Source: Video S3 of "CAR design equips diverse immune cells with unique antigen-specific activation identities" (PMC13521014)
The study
The authors put anti-CD19 chimeric antigen receptors (CARs) of three designs into human cord blood stem and progenitor cells, let these differentiate in immunodeficient NOG-w41 mice, and compare the resulting human immune cells from the spleen.

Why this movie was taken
To look broadly at how CAR-expressing cells behave with target cells. Sorted GFP+ (CAR-carrying) myeloid cells with the 4-1BB/ζ design were co-cultured 1:1 with A549 tumour cells expressing human CD19 and mKate, in a U-bottomed well. Label-free quantitative phase imaging (Livecyte, 10×), greyscale, one field; no fluorescence is shown, and cell types are not labelled. The authors told effectors and targets apart by morphology. One image every 15 min for 48 h; printed clock is h:min:s. Scale bar 200 µm.

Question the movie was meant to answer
How do the cells in this co-culture behave over 48 h, and do effector and target cells make physical contact?

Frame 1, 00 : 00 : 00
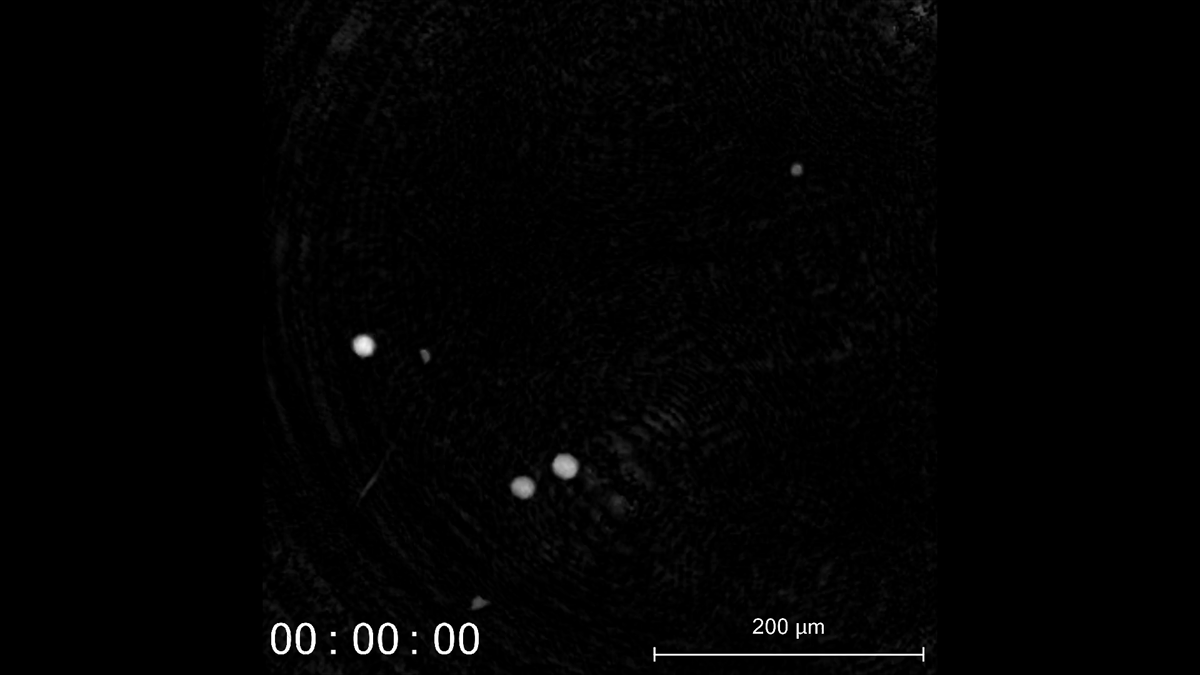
This co-culture pairs two human cell types. The targets are A549 lung carcinoma cells, normally adherent and migratory, made to display CD19. The effectors are myeloid cells that differentiated in mice from CAR-transduced cord blood progenitors. Their CAR binds CD19 outside the cell and carries 4-1BB and CD3ζ signalling domains inside. In T cells, ζ-chain ITAMs recruit ZAP-70; in myeloid cells the related kinase Syk can probably take that role, and in other CAR-macrophage work this drives phagocytosis and cytokine release. All of this requires membrane contact, so the film asks whether the cells meet and what follows.

At the start the cells are sparse and apart. Phase signal reports optical thickness, roughly dry mass per area, so the three bright, round cells about 17–20 µm across are probably A549 cells, detached and not yet spread on the substrate. Three dimmer bodies about 8–10 µm across fit myeloid cells by size; the two irregular ones may already be polarised or adhering, though debris is possible. No small cell touches a large one: the closest pair is separated by a few cell diameters, and two large cells lie near each other without touching. No CAR engagement is therefore visible yet, and a single frame cannot show motility or viability.

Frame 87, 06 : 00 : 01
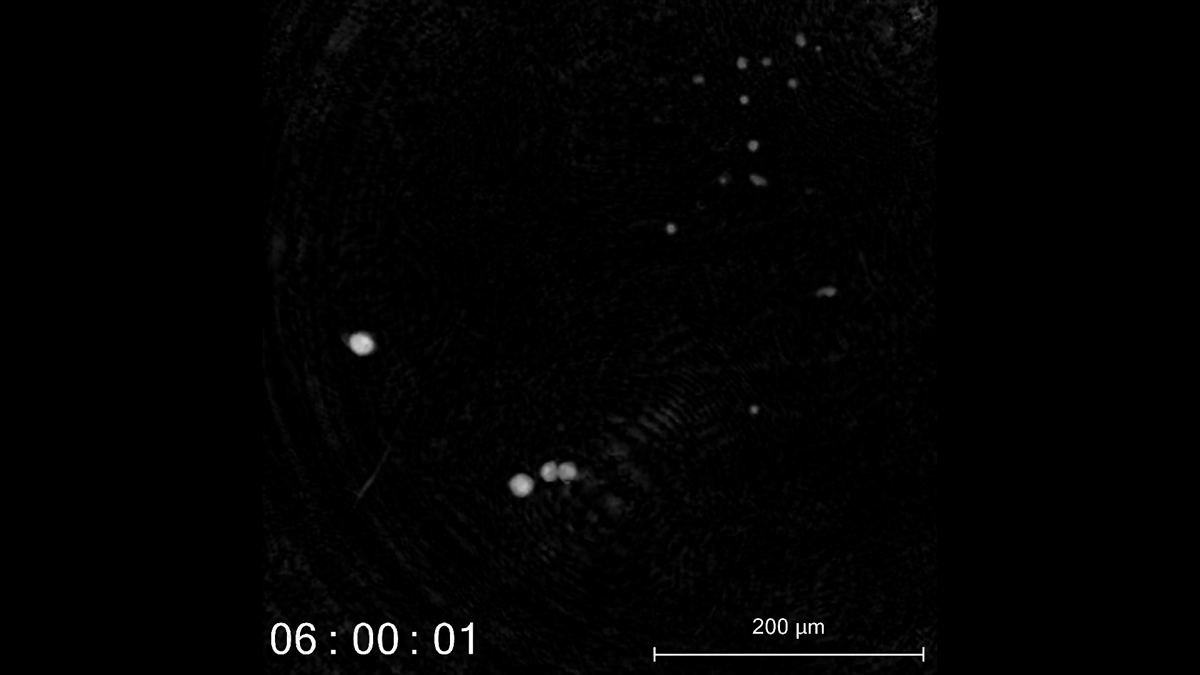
One A549 target divides, so it is alive and cycling. The larger cell of the pair stays single, about 21 µm wide, through 03:15 and is two touching cells by 03:30. The daughters look like one compact, very bright body at 04:45–05:00, probably stacked along the light path, then lie side by side again. The targets stay round. In the matching T-cell film many A549 cells spread, so a U-bottom alone explains this poorly; these cells may be weakly adherent for another reason.

The small bodies rise from three to about a dozen, too fast for division, so they entered from outside the view. They come from several sides and converge: three followed from about 100–240 µm away lie within roughly 45 µm of one point by 02:00, covering up to 70 µm in 15 min at first and then slowing. That fits settling or rolling toward a low point of the well at least as well as chemotaxis. One passes within a few micrometres of a target at 02:00 without stopping. Another is three-armed at 05:00, then two-lobed and comma-shaped, which supports a live, polarising myeloid cell over debris. The isolated target shows changing dim lobes, either its own protrusions or a small cell touching it, so CAR engagement remains unproven.

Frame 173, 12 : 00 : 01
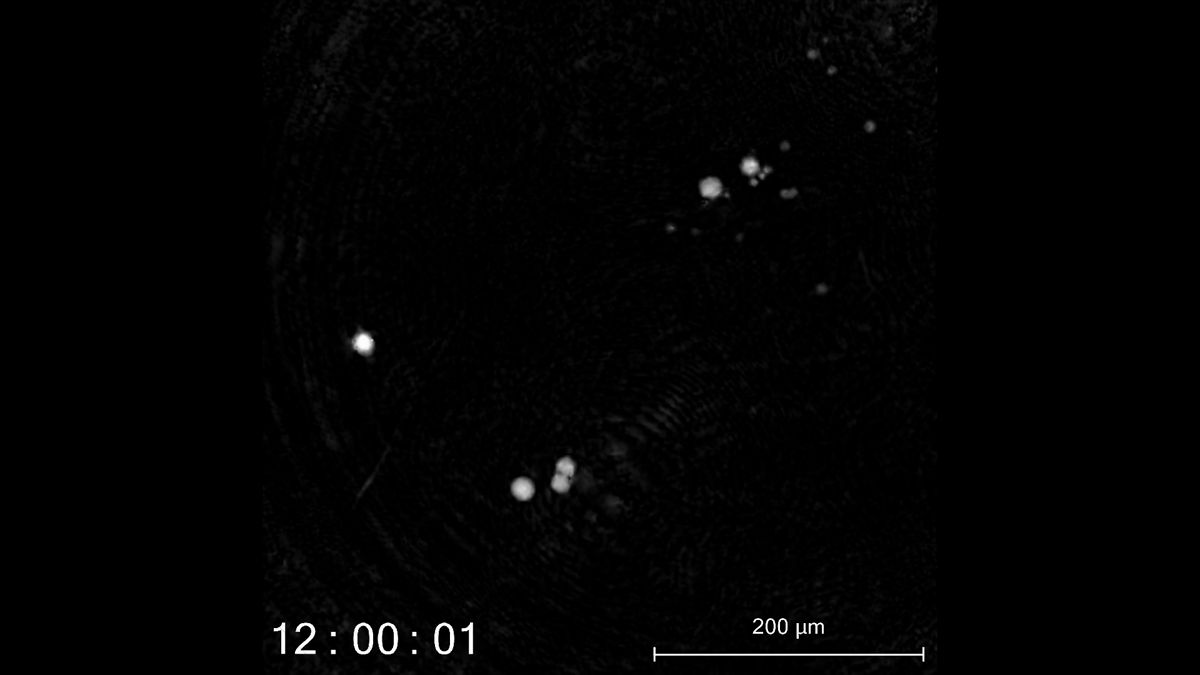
Effector-sized bodies reach an A549 target, and its surface becomes ragged afterwards. Two round bodies about 17–18 µm across, probably A549 cells, enter the view at 07:45 and 08:30 and come to rest in the small-cell group. The second covers about 75 µm in its first 15 min while staying round, which suggests rolling or fluid drift more than crawling. Small bodies about 5 µm across then move in from the outlying group; one abuts the upper target by 10:15 and three by 11:00. The target is still smooth at 11:15, so these arrivals are separate bodies, probably small myeloid cells, and not its blebs. By 11:30 it is ragged, and by 12:00 more compact. Contact followed by damage fits CAR-driven injury, but this is one target without a control. Nothing is clearly lysed or engulfed.

The isolated A549 cell rounds up smoothly by 07:00, cleaves at 07:30 and is two cells by 07:45, which later overlap, probably stacked. Its lobes vanish before division and return around the daughters, so they were probably its own protrusions. A body of about 5 µm touches the older daughter pair at 09:45, then is lost against it.

A lone myeloid-sized cell, away from any target, has rounded up and loses roughly half its phase signal by 11:00, most of it in 30 min, then barely moves. It has probably died.

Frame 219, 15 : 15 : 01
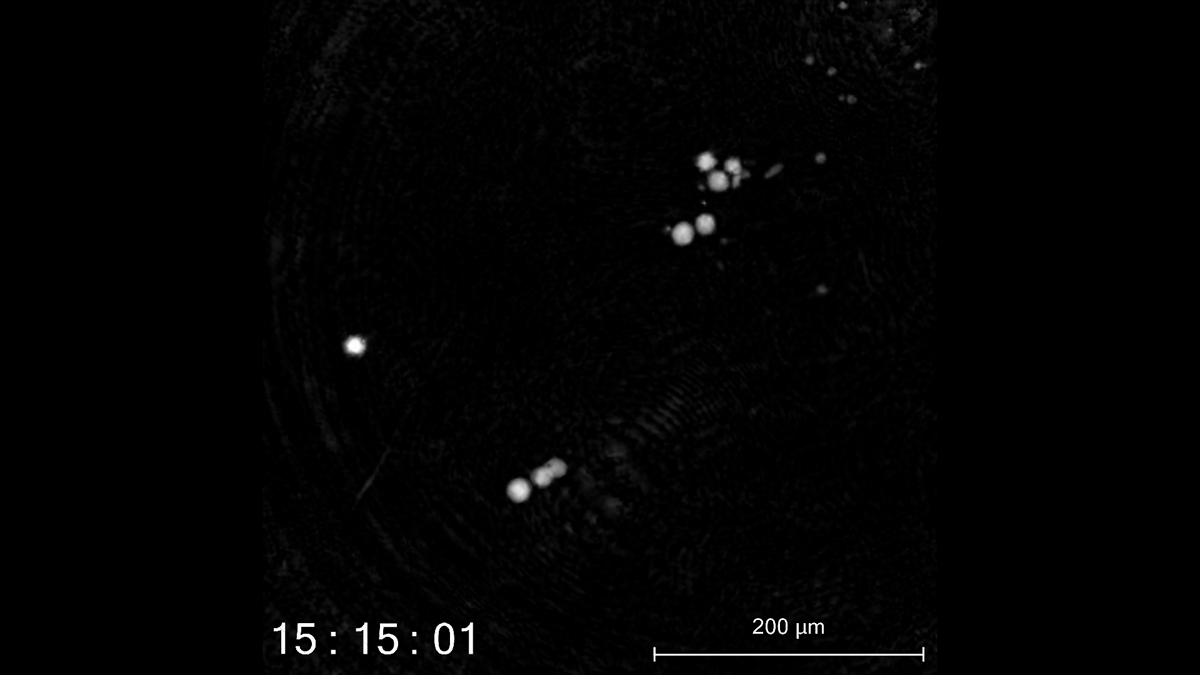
Tumour cells are collecting around the myeloid group, so contact is probably being brought about largely by passive transport. Three more round, A549-sized bodies join the two already there. One covers about 105 µm in 15 min without spreading, far faster than A549 cells usually crawl. Arrivals from opposite sides suggest rolling toward a low point of the U-bottom, which supports the earlier drift reading over active pursuit. The other targets hardly shift, perhaps because they are weakly attached.

Contact has unequal consequences. The target already surrounded by small bodies stays shrunken and knobbly. The first newcomer arrives smooth, touches its neighbours by 13:15, is mottled by about 13:30, and is ragged and slightly smaller by 14:30–15:15. This fits blebbing and early death, possibly CAR-driven, but detachment stress could look the same, and few effectors visibly touch it. The neighbour it touches remains smooth. A nearby myeloid-sized cell elongates into a spindle, so it is probably alive and motile. No engulfment is visible.

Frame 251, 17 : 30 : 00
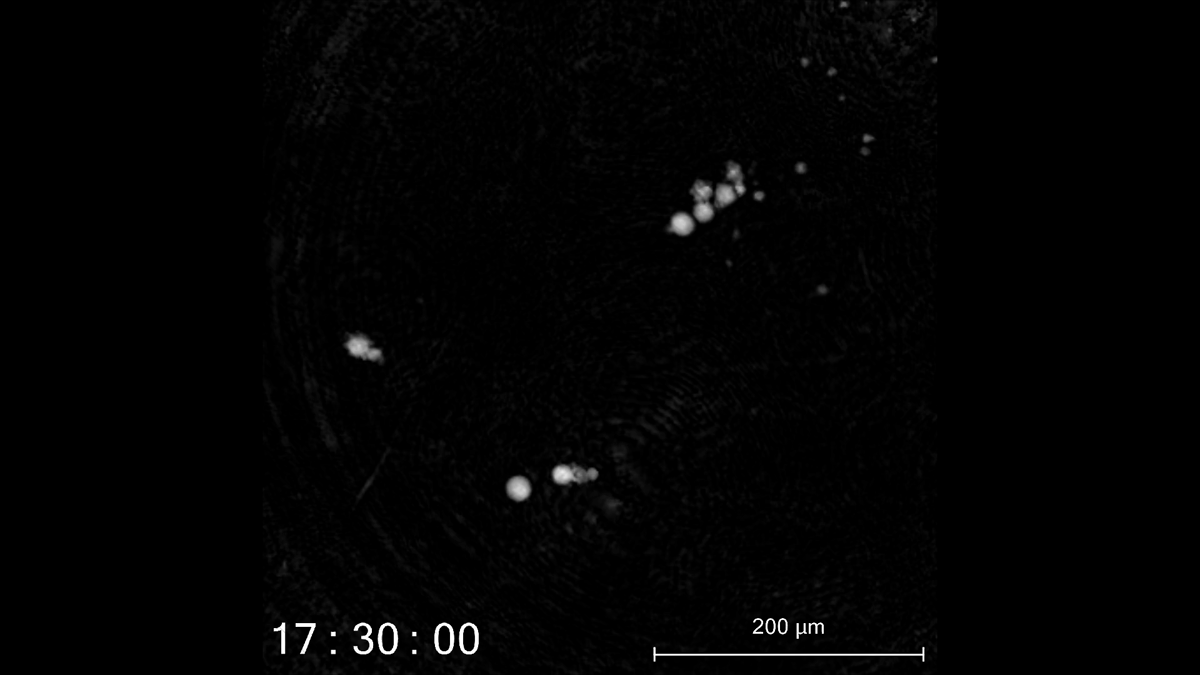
Several A549 targets now break up into lobes, probably by apoptosis, and not only where effectors gather. The outer cell of the older daughter pair is smooth at 16:45, ragged by 17:00 and a chain of small bodies by 17:30, while its sister stays round. In apoptosis elsewhere, caspases cleave ROCK1, and actomyosin contraction then drives blebbing (PMC8087448). A small body touched that pair hours earlier, but no myeloid-sized cell visibly approaches just before the break-up, so the bodies beside it are more likely its own fragments than attackers. At the isolated target, the two overlapping daughters gain a small side body by 16:30, with no visible approach, and are lobed by 16:45. One daughter may be dying there, although unstacking could contribute.

In the cluster, the two upper targets fragment further, while the lower pair, touching them from about 15:45, remains largely smooth. The spindle-shaped cell shortens by 15:30, supporting a motile effector.

Breakdown at separate sites within about an hour weakens contact-dependent CAR killing as the sole explanation; detachment stress (anoikis) or secreted factors such as TNF are plausible. No engulfment is visible.

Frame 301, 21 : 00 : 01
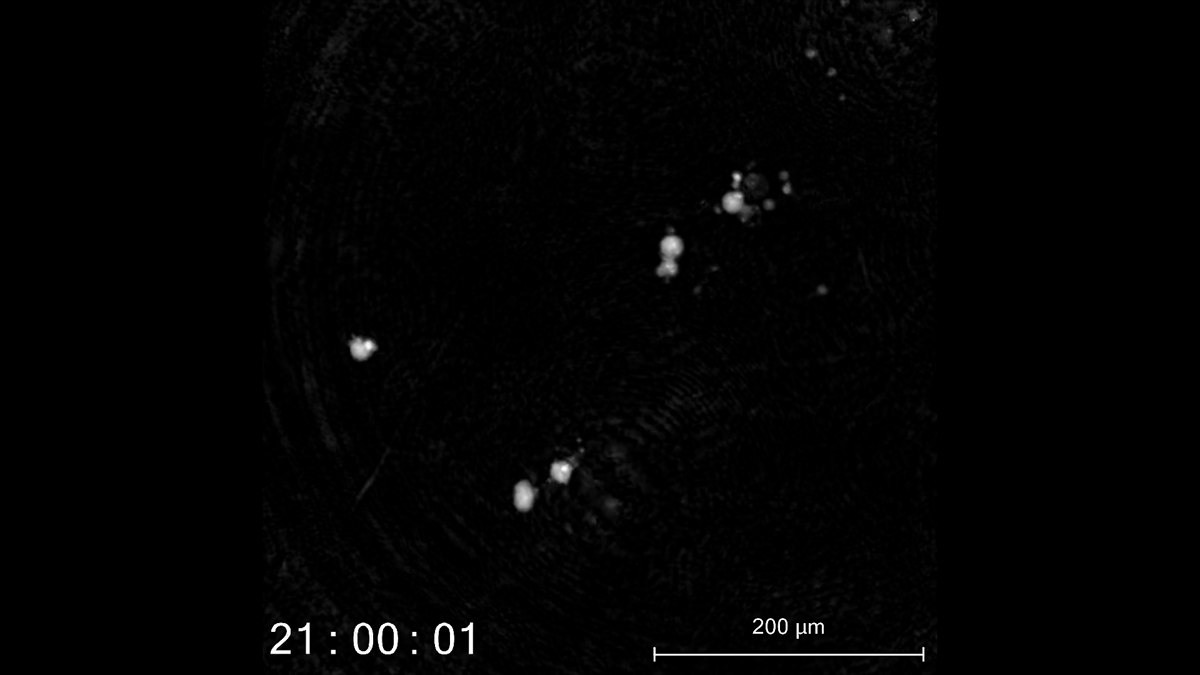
Targets that had broken into lobes now appear to lose their contents, which fits late, secondary necrosis after apoptosis. The upper damaged body in the cluster turns pale within 15 min, by 17:45, and thins to a faint shell. The second stays lobed longer, is pale and rounded by 19:00, holds that form until 20:00 and is broken by 20:15. Falling phase signal in a swollen body suggests water entry and leakage of dry mass through a failed membrane; in other phase imaging, apoptotic bodies left without phagocytes end in such a steep mass loss (PMC6994697). A third cluster target, smooth at 18:45, is mottled by 19:00–19:15 and shrinks into lobes, while the two other large ones stay smooth. The dead daughter's fragments also fade, and its sister persists.

Meanwhile the undivided cell of the original pair divides between 19:00 and 19:15, and its daughters then overlap. Active cycling argues against a uniformly toxic medium, so local or cell-specific stress is likelier.

Two effector-sized cells approach the remains from the side, after breakdown began. They may follow "find-me" signals such as ATP, or just drift. Neither visibly engulfs debris, and CAR killing remains unproven.

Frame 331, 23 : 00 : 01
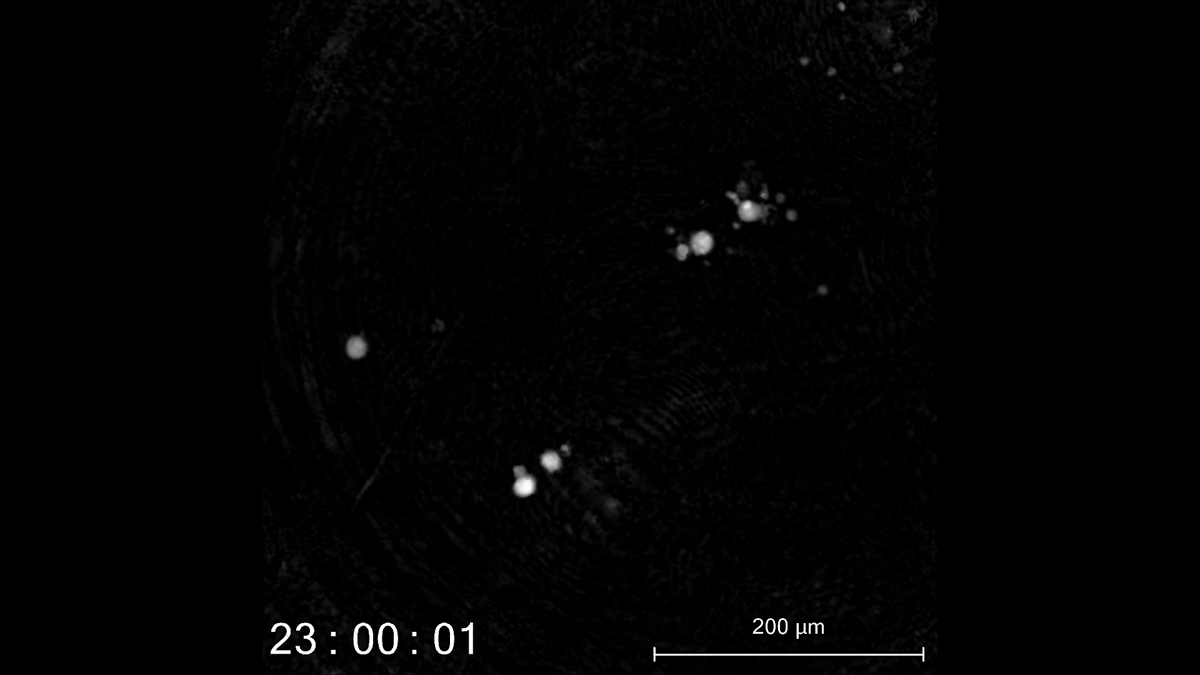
One daughter at the isolated site has probably been lost. The overlapping daughters stay lobed, with a steady total phase signal, until 22:15. Then a round body about 10 µm across separates, lies roughly 45 µm away by 22:30, and is only a faint, ragged remnant by 22:45. The target left behind is smooth and dimmer, and holds only about 60% of the phase signal the two daughters had together. That fits one surviving cell, with the departing body the shrunken remains of its sister, better than an attached effector. No effector was seen arriving, so this death, too, lacks a visible attacker.

A body about 9 µm across sits against the recently divided pair from 21:45, while those daughters stay smooth and pack into one very bright body, probably stacked again. It takes shape from dim, lumpy material lying between the pair and the surviving older sister at 21:15–21:30, so it is more likely remnant material than a new effector, and CAR engagement is unproven.

In the cluster, the lobed target shrinks further beside a still-round neighbour. The other large target shows a dim, uneven shoulder where the remains of its ruptured neighbour lie against it. No engulfment is visible.

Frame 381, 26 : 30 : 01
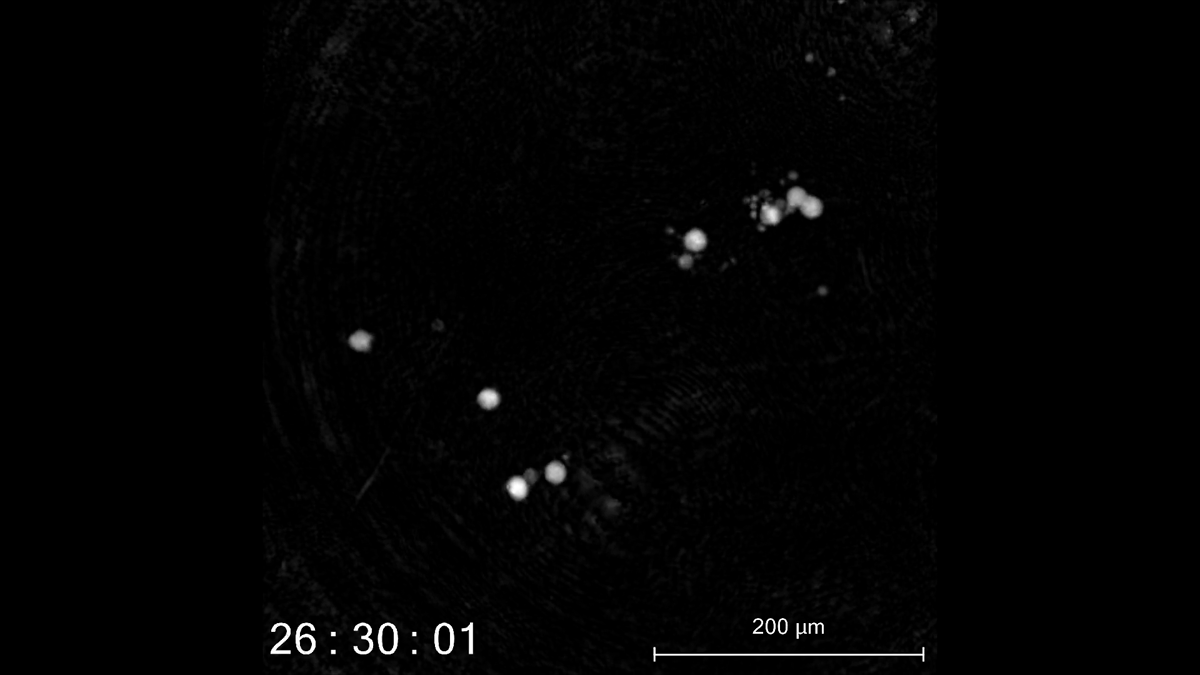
Another A549 target in the cluster breaks up or blebs heavily, possibly by apoptosis, while its large neighbour survives equally long crowding. The round target that had gained a shoulder is lobed by 23:30. By 25:30 it has become a smaller core among bodies of roughly 3–5 µm, like apoptotic bodies. Small bodies touched it beforehand, so CAR-triggered killing is possible, but debris from earlier deaths also surrounded it. The nearby large target stays smooth as its shrunken neighbour fades. The body beside the recently divided pair has stayed close for over four hours without visible damage to them, but it has dimmed by about a third by 26:30. That looks more like a remnant losing its contents than a live effector holding a target.

Fresh targets keep arriving. A joined pair of round cells enters by 24:00, turns as a unit and meets the cluster by 26:00. This fits rolling with firm cell–cell adhesion, perhaps after division. Another round cell appears by 26:00 and moves about 30 µm in 15 min before pausing; its origin is unclear.

The single cell left at the isolated site stays round until 24:45, then turns knobbly from 25:00, although its phase signal hardly changes, so it is not leaking. No engulfment is visible.

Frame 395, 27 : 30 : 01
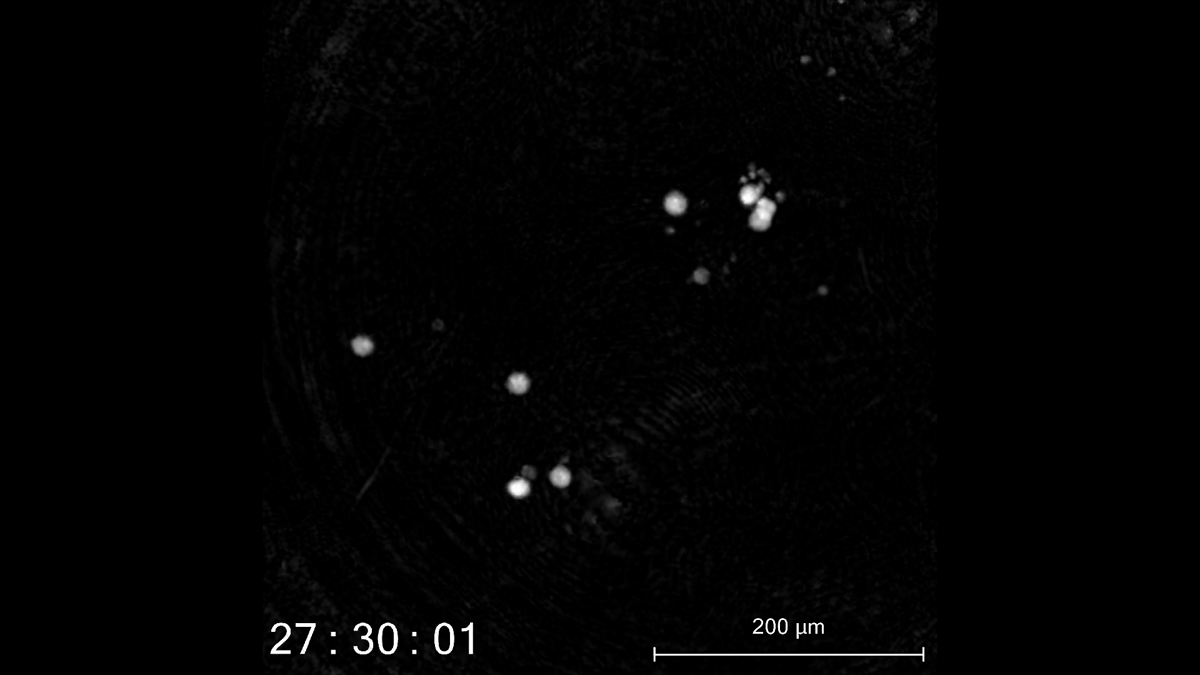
The A549 targets keep separating and regrouping, and contact again leads to no clear new death. The smooth cluster target moves off its shrunken neighbour after hours beside it: their centres go from about 17 to nearly 60 µm apart, and the target stays round. So that contact was neither a stable engulfing grip nor lethal over this period. A small body beside it stays fixed as the target slides past. It has held that spot since about 05:30, before any target arrived, so it is not a fragment of them; it may be an adherent or dead myeloid cell, and long contact with it has not visibly harmed this target.

The joined pair, the damaged core and its fragments turn together by roughly a quarter-turn between 27:15 and 27:30, so they are probably mechanically bound and rolling. The round newcomer moves the opposite way in the same interval, which argues against one uniform flow.

The isolated target, knobbly at 26:30, is nearly round again by 27:00, so its surface change was largely reversible. The body beside the recently divided pair keeps dimming, as a leaking remnant would, and the pair shows no visible damage. No engulfment is visible.

